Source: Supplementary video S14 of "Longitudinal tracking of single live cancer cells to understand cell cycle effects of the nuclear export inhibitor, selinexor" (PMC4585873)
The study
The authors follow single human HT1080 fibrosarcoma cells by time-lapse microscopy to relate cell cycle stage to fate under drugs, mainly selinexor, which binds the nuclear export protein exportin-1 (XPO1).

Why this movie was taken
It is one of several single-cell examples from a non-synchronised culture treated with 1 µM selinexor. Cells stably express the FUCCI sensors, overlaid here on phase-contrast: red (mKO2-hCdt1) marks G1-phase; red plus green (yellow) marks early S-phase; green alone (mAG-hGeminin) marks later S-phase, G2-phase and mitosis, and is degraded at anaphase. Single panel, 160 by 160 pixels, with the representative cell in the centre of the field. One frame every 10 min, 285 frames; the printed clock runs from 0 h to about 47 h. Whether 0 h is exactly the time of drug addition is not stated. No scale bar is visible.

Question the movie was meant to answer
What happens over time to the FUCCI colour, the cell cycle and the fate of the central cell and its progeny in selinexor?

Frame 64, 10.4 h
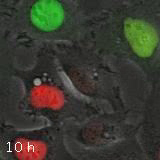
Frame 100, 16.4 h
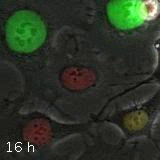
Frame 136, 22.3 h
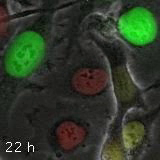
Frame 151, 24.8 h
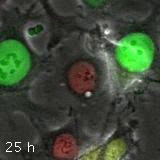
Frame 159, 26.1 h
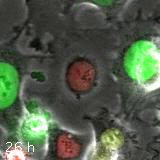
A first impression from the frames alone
A slow mitosis comes before G1 arrest in both daughters, as a mitotic-duration memory would predict. Seen: the mother rounds by 7.3 h and divides at about 9.3 h (rounding to elongation about 1.8 h). Both followed products then keep hCdt1 without nuclear hGeminin to 47.0 h. The notes put controls at 40 to 50 min. Established: in other work, mitosis prolonged past a threshold makes daughters arrest in G1 through 53BP1, USP28 and p53. HT1080 cells are generally reported to have wild-type p53. Inference: the arrest could be set by time spent in the mother's mitosis, rather than or as well as by nuclear trapping of p53 and p21 in the daughter's own G1. Shared sister fate fits inherited memory, but also fits a drug acting on both sisters.

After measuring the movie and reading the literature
Slow division, then G1 arrest: link unproven
One selinexor-treated cell took about twice as long to divide as two control cells and its two daughters then stayed in G1, but cells with no recorded division in the drug also stall in G1, so the slow division is not needed to explain the arrest and a smaller contribution is untested.

The tests that would show a mitotic memory could not be run: only one treated mitosis can be timed in the movies opened, and there is no USP28 or 53BP1 loss and no drug added after anaphase. What follows concerns whether a slow mitosis is needed, not whether it contributes.

The observation holds. The mother keeps hGeminin in an intact nucleus to frame 43, is rounded and green-filled by frame 45, stays a ball through frame 55, and elongates and divides at 56 to 57 as green is lost. Breakdown to anaphase takes about 110 to 120 min, against about 50 min in each of two control mitoses, S1 and S10. No frames repeat. Both daughters, 2 of 2, stay red without nuclear green of their own, although B was joined by eye across a gap.

The proposed cause is not supported as the main one. Of cells treated in G1, 53% die and 22% arrest without dividing in drug, and they die at very similar rates to daughters of S/G2-treated mothers. One neighbour here stays red to about 13.8 h with no division in the sampled frames. S12 and S13, 2 of 2, open with the cell already red and still show a long G1. After RO-3306 release the mitotic index falls at least as fast with selinexor. The simplest account is a block acting in each cell's own G1, probably through retained cargo such as p53 and p21; that mechanism was not imaged.

Several results lean the other way. A quarter of G1-treated cells divide, but all daughters born in drug die or arrest. S12 and S13 cells eventually gained green, while the S14 daughters did not. The S5 cells met drug only shortly before mitosis, this mother at least 7 h earlier by the clock. Clock zero may not be drug addition. Crm1 has mitotic work at kinetochores (abstract), so a drug-made delay is plausible. And the duration is close to the ~100 min followed by 53BP1- and USP28-dependent arrest after centrosome loss. I therefore leave about one in ten for an added memory.

The daughters' arrest is the paper's own result and this cell is its printed example. Only the timing of one mother's mitosis is new, and I did not find it in the parts of the paper read. Figs 1 to 3 and Table 1 were not viewed. On this evidence it is a prompt to measure the full tracks, not a finding about memory.

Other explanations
1. Mitotic stopwatch (53BP1, USP28, p53) sets this arrest in main part. For: about 115 min is close to the ~100 min acentrosomal mitoses followed by G1 arrest; 2 of 2 sisters agree; the paper treats HT1080 as p53 wild type. Against: stalls in G1 without a recorded mitosis in drug, and no delay evident in S5a. About 0.05.
2. Stopwatch adds to the direct effect in this cell. For: the stricter fate of cells born in drug and the later S entry in S12 and S13. Not excluded. About 0.1.
3. Segregation error or DNA damage in the slow mitosis arrests the daughters. The division looks bipolar with two similar single nuclei; 20x images cannot exclude small errors. About 0.05.
4. The delay itself may be ordinary cell-to-cell variation, not a drug effect; with 1 against 2 this cannot be ranked, and it does not bear on the cause of the arrest.
5. Dropped or repeated frames: rejected, no near-duplicates and a steady printed clock.

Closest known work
Nearest opened paper on mechanism: PMC4946878 (opened in part). Mitoses of ~100 min against ~30 min after centrosome loss, then G1 arrest needing 53BP1, USP28 and p53. Same: time scale and G1 arrest. Different: no XPO1 inhibitor; cause proven by knockout.
PMC4585873 (source, opened): same movie and same daughter G1 arrest; no mitotic duration found.
PMC11466822 (review, opened in part): single-cell tracking links mitosis past a threshold to p21 and daughter G1 arrest.
Abstracts only: PMC12815461 and PMC12316910, stopwatch under taxane and its bypass after G2 damage; PMC4537003, SINE drugs give G1 arrest with nuclear p53 and CDKN1A; PMC12246119, Crm1 recruits RanBP2/RanGAP1 to kinetochores and spindles, a plausible route to a delay.
Left as new: only the timing of one mitosis in selinexor at about 110 to 120 min. No paper found joins selinexor, mitotic duration and daughter arrest, but searches were few.

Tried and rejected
Repeated or dropped frames: none found. Dating mitosis in S11 to S13: not possible. The mitosis at the right edge of S14 (division by about 0.5 h): its onset precedes frame 1 and its daughters leave the field, so fate was not scored; yellow cells near daughter A at 14 to 20 h could not be assigned to it. Green in daughter A at 32 h and daughter B near 40 h: passing or overlapping green cells rather than hGeminin return. The centre-blob tracker failed after division in S14, so timing rests on viewed frames and summed green. S2 (PD0332991, normal division then arrest by legend) and S15 to S18 were not opened; the five-movie limit was reached.

